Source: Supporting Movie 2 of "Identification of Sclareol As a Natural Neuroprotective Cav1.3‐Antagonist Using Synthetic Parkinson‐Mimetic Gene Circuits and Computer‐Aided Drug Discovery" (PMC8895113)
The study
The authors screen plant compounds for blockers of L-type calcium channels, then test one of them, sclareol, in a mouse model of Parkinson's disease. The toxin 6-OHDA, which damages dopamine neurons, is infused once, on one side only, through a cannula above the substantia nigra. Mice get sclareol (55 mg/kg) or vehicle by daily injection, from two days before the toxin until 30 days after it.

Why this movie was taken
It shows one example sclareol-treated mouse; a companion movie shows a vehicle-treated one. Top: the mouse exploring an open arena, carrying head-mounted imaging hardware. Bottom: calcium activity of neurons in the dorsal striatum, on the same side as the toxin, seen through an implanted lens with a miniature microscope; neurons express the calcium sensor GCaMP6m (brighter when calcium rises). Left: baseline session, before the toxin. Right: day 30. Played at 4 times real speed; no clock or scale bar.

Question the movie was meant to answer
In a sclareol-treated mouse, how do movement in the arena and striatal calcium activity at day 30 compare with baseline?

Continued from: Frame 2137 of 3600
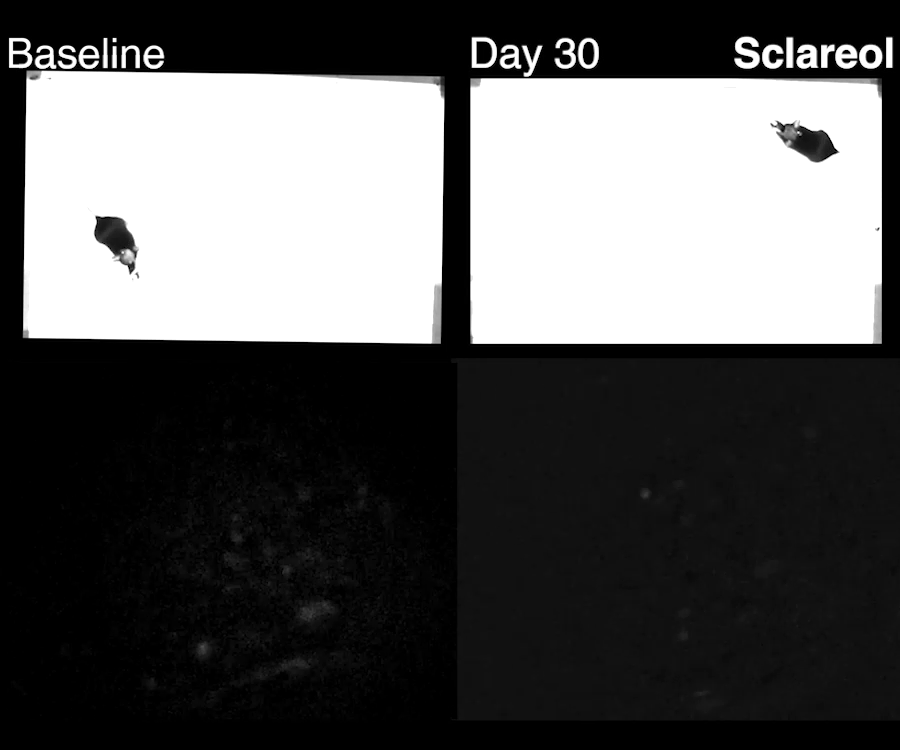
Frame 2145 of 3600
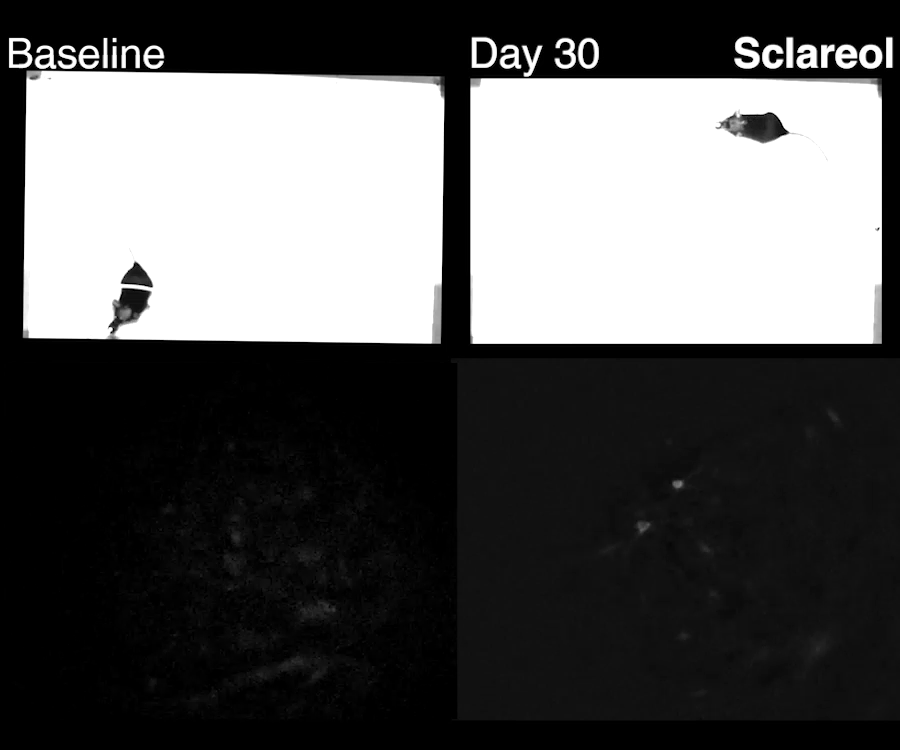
At day 30, the striatum hands activity from one small set of spiny neurons to another as the mouse keeps advancing and swings parallel to the far wall. The one clearly lit cell goes dark while two neighbours, barely detectable before, become the brightest in view. A faint lower cell stays in place, so this is a change of active neurons rather than tissue shift. Thin processes now show around the pair, especially the lower cell, probably dendrites loaded with calcium. Aligning its path with the wall may have brought the new cortical drive. But the turn is modest and the mouse never stops, so continued travel also recruits fresh cells, softening my earlier emphasis on choosing a new action.

At baseline, the mouse swings its heading and reaches the near wall with its head at the edge. A lower side cell fades almost completely and a central one dims, leaving mostly background streaks. Excitatory drive probably falls on arrival, as at several earlier ones.

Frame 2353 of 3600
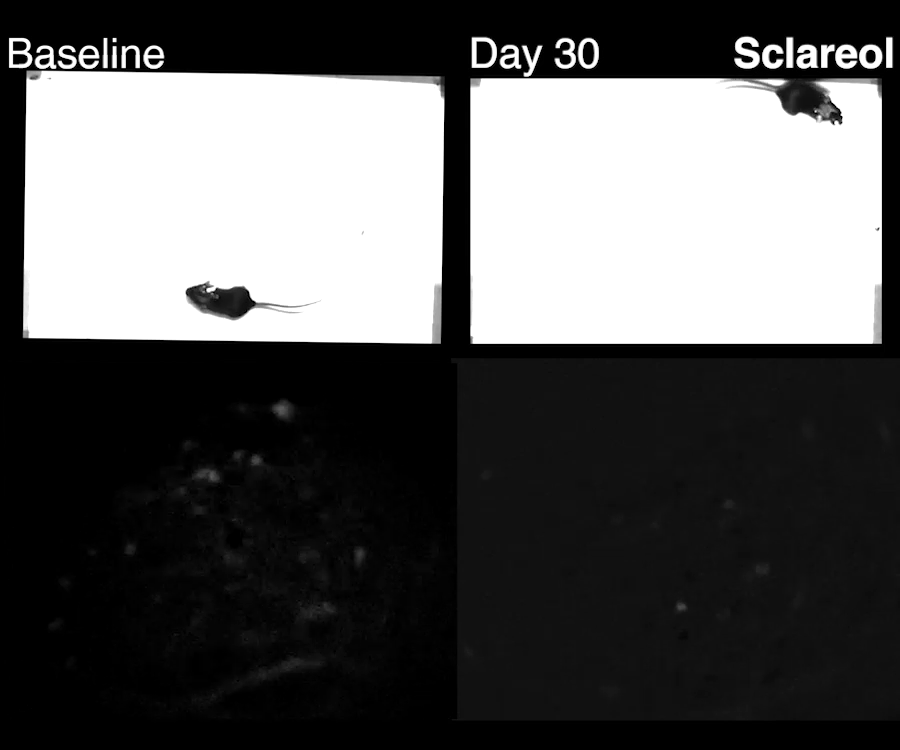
The day 30 striatum falls nearly silent as the mouse reaches the far corner, then recruits only a few neurons at a time while it stays there. On the approach, long curving processes light up around a cell near the earlier pair. They are probably dendrites filling with calcium, though motion could exaggerate their outlines. In the corner, a peripheral pair fires first, then single central and upper cells in turn, and a small group led by one bright cell with processes once the mouse has turned to face into the arena. It next dashes along most of the far wall with up to ten sites active, dropping to about five near the end. Running thus brings recruitment back after rest, though fewer cells than on the previous dash, so cortical drive probably depends on the action as well as its speed.

The baseline mouse circles most of the arena. Two peripheral cells flare at a far corner and about 15 sites are active as it follows the far wall. It then stops beside the side wall and its network falls almost completely silent, until a dozen or so cells, mainly an upper group, light up once it has turned onto the near wall. Silence at rest is therefore not peculiar to day 30, whose dash shows that fast running persists.

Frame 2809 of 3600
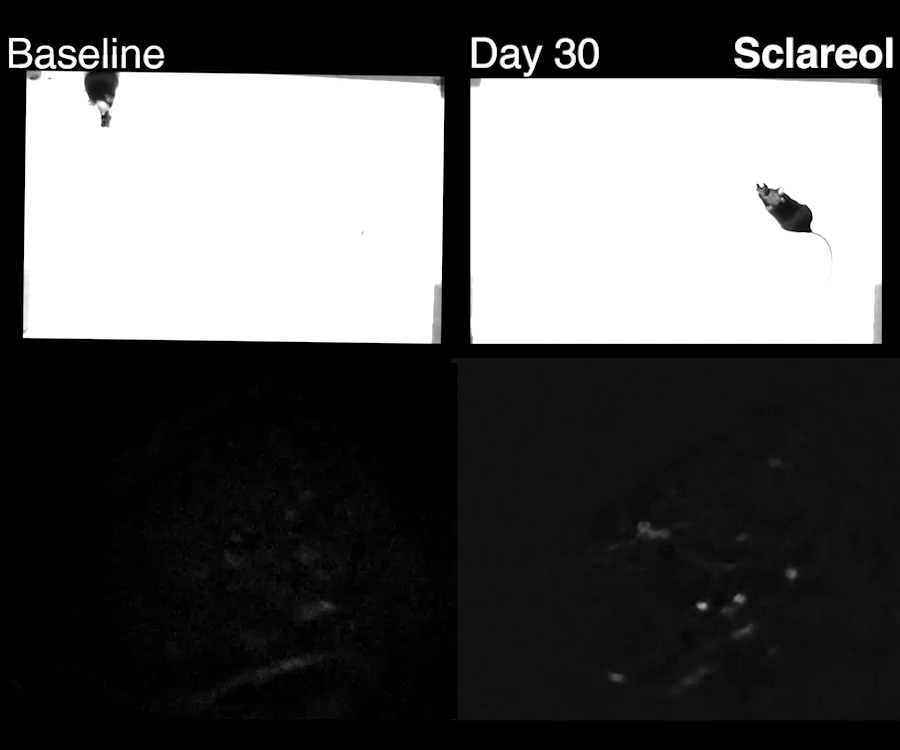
The day 30 striatum keeps recruiting changing groups of neurons while the mouse makes its widest excursion in several intervals. It is nearly silent in the far corner, then a dozen cells light up once the mouse is heading back along the far wall. The curved outlines near the lower edge are probably motion distortion. Another group is active after it turns at the opposite end, but only a pair is lit when it starts down the side wall, and one bright cell remains at the diagonally opposite corner. The strongest recruitment follows. As the mouse runs along the near wall and presses into its end corner, up to about 29 sites light up, shifting from a lower to an upper group. About ten cells are active when it crosses open floor, one with bright processes, probably dendrites.

Repeated reversals, without sustained circling, argue against strong one-sided rotation.

The baseline mouse twice crosses open floor on a similar heading with little activity. It then stays near one corner for nearly half the interval, almost silent except when about a dozen cells flare as it reorients. Here day 30 travels nearly twice as far, because the baseline mouse makes its longest pause, although baseline has covered more ground so far. Dopamine sparing remains an inference.

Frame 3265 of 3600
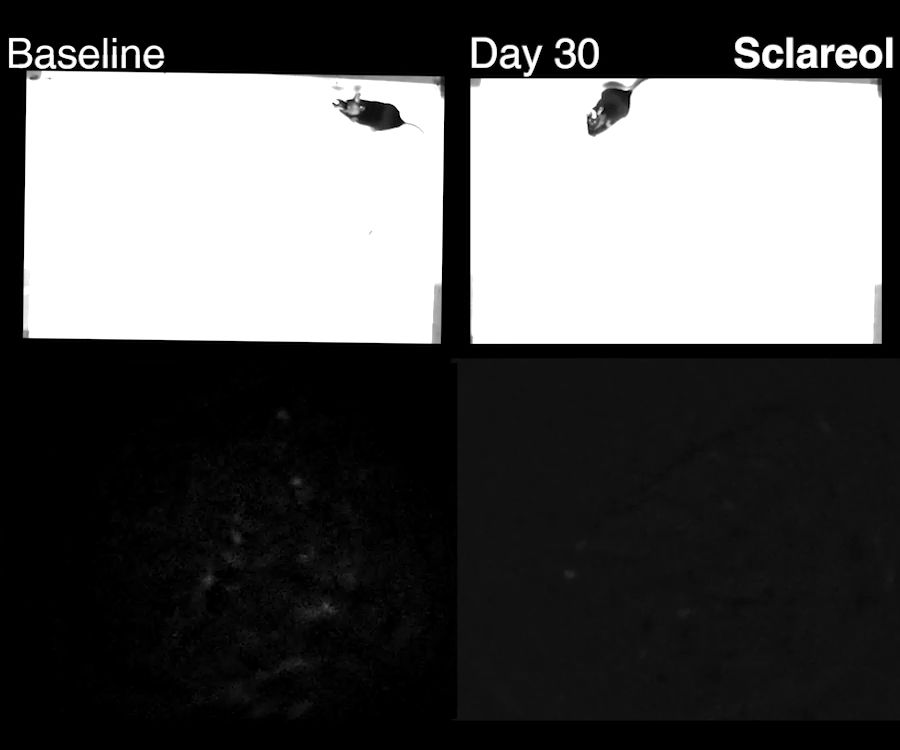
The day 30 striatum goes quiet at each pause and recruits neurons again with each new bout. The previous ensemble is gone once the mouse reaches the far wall. On the next open-floor crossing two to eight cells are lit at a time, against ten or more on the last, so being in the open does not fix the number recruited. A row of upper cells fires as the mouse turns out of a corner, and about ten more cells fire as it runs along the far wall. While it then lingers at the far side, only occasional single cells flare, one with branching processes. When it swings out from that corner and leaves along the wall, about 14 and then 12 sites light up, and almost none remain when it stops again. Recruitment thus follows the start and vigour of action, with size varying in ways these views do not explain.

The baseline mouse travels about twice as far as the day 30 mouse here. One upper cell with a long, probably dendritic, process flares at a corner, and most of its runs light up fewer than a dozen cells, but nearly 20 sites flare while it turns at the near wall.

The day 30 mouse still moves vigorously, but spends more of this stretch paused. Neither point shows whether dopamine was spared.

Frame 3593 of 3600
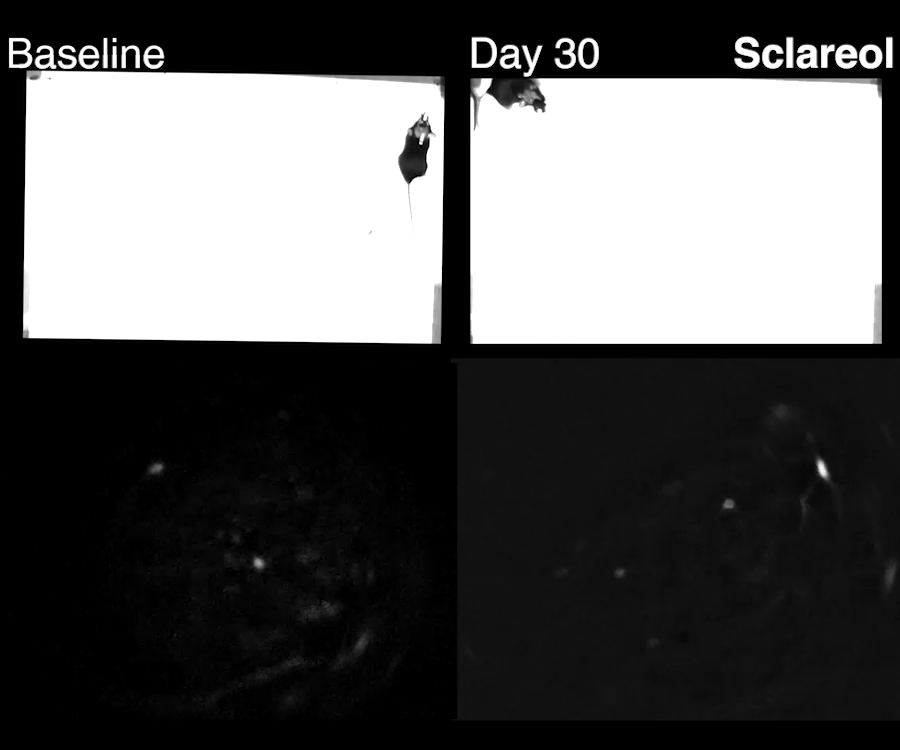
The day 30 striatum quiets as the mouse settles in a far corner, then recruits neurons again without any relocation. A few peripheral cells are lit as the mouse turns toward the wall; once it settles, the network is near silent apart from one or two cells flaring at intervals. At the end, with its pose almost unchanged, about half a dozen cells are active, the brightest with branching processes, probably calcium-filled dendrites. Head movement, sniffing or preparation to leave could drive this, but none is resolved.

The baseline mouse's positions fit nearly two laps in one direction, broken by a stop at the near corner. Its neurons are nearly silent on the first climb of the side wall, but two cells shine at a similar place and heading on the second, so neither alone sets firing. Such one-way laps before toxin also show that they need not signal a lesion.

This stretch strongly favours baseline for travel. Over the whole movie the day 30 mouse covers a little over half the baseline distance, because it moves for less of the time rather than more slowly. It retains fast running, turns both ways and movement-linked recruitment. Attributing that to sclareol or spared dopamine needs the vehicle group and dopamine measurements.

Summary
Cortex and thalamus excite striatal spiny neurons, and dopamine tunes how readily they respond. Most neurons seen here are probably spiny, and GCaMP6m reports the calcium that follows their firing. In both sessions, changing groups of neurons lit up as the mouse ran, turned or probably reared, and the network fell nearly silent when it rested.

At day 30 the mouse sat in a corner until about frame 415, when more than 30 sites lit up just before it left. Similar bursts came at probable rears (625, 889, 1027) and during runs (793, 1327, 2005, 2779). Activity passed between cells within single runs and turns (1369–1385, 2097–2145). The mouse and its network were quiet after 1429, around 1645–1885 apart from turns, and from about 3337 to just before the end.

Baseline followed the same rule: almost silent when still (37–61, 1243–1255, most of 2640–2840) and strongly recruited at take-off (73, 1285). On average about 2 sites were active at rest in either session, and 11 (day 30) or 12 (baseline) in the fastest running. Speed did not explain everything: equally fast stretches recruited different cells and numbers.

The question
Movement at day 30 was reduced in amount but not in vigour. The mouse covered about 44 arena depths against 79 at baseline and moved for 23% of the time against 43%, with eight long pauses against essentially one. Its typical speed while moving was similar, and its fastest dashes were at least as fast. It turned both ways, with no net turning along its path. Habituation, the lesion or the drug could each explain the extra resting.

Striatal activity at day 30 stayed sparse, changing and tied to movement (rank correlation with speed 0.65, against 0.46 at baseline). Absolute levels cannot be ranked, because the panels are scaled differently.

The companion vehicle mouse differs at day 30: it travelled more than twice its own baseline distance, mostly in laps in one direction (about 104 against 29), and its activity barely followed speed (0.13), though it was seldom still. Turning toward the lesion is a known result of one-sided dopamine loss [PMC6767564], but that mouse already favoured the same direction at baseline (48 laps against 16), and the lesion side is not given. The contrast fits protection by sclareol but does not prove it: each group is one animal, dopamine is not measured, and hemilesioned mice also keep moving [PMC8163504]. Nor would protection identify the channel, since sclareol was later reported to be neither potent nor selective for Cav1.3 [PMC12445503].

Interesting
1. At day 30, three lower-side cells active at frame 1 fired together again at 649–655 and 1387–1399, in different actions. All three were co-active in six sampled frames, against about one expected from their activity rates. Dark spots in the quiet field lie almost entirely where cells light up at other times, so silent cells are probably dipping below their reference, not lost. A reusable ensemble is plausible, with moderate confidence; test with registered traces and larger shuffles.

2. Some of the largest day 30 ensembles (25–38 sites) accompanied probable rears rather than travel (415, 625, 889, 1027). Raising the head and body may draw on a broad set of spiny neurons, or image motion may inflate the count. A side camera and head accelerometer would separate these.

3. At matched speed, baseline recruitment fell from about 14 sites in the first third to 5 in the last; day 30 fell only from about 9 to 7. Novelty wearing off could do this: locomotor recruitment also declines with experience in other mice [PMC11185645]. Bleaching is possible, although the static background did not dim. Repeated sessions without toxin would test it.

4. Probable dendrites fill with calcium in both sessions (baseline 1867, 2953; day 30 2143, 3593), so there is no sign here that sclareol changed dendritic calcium. Two-photon imaging in identified D1 and D2 cells could test it properly.

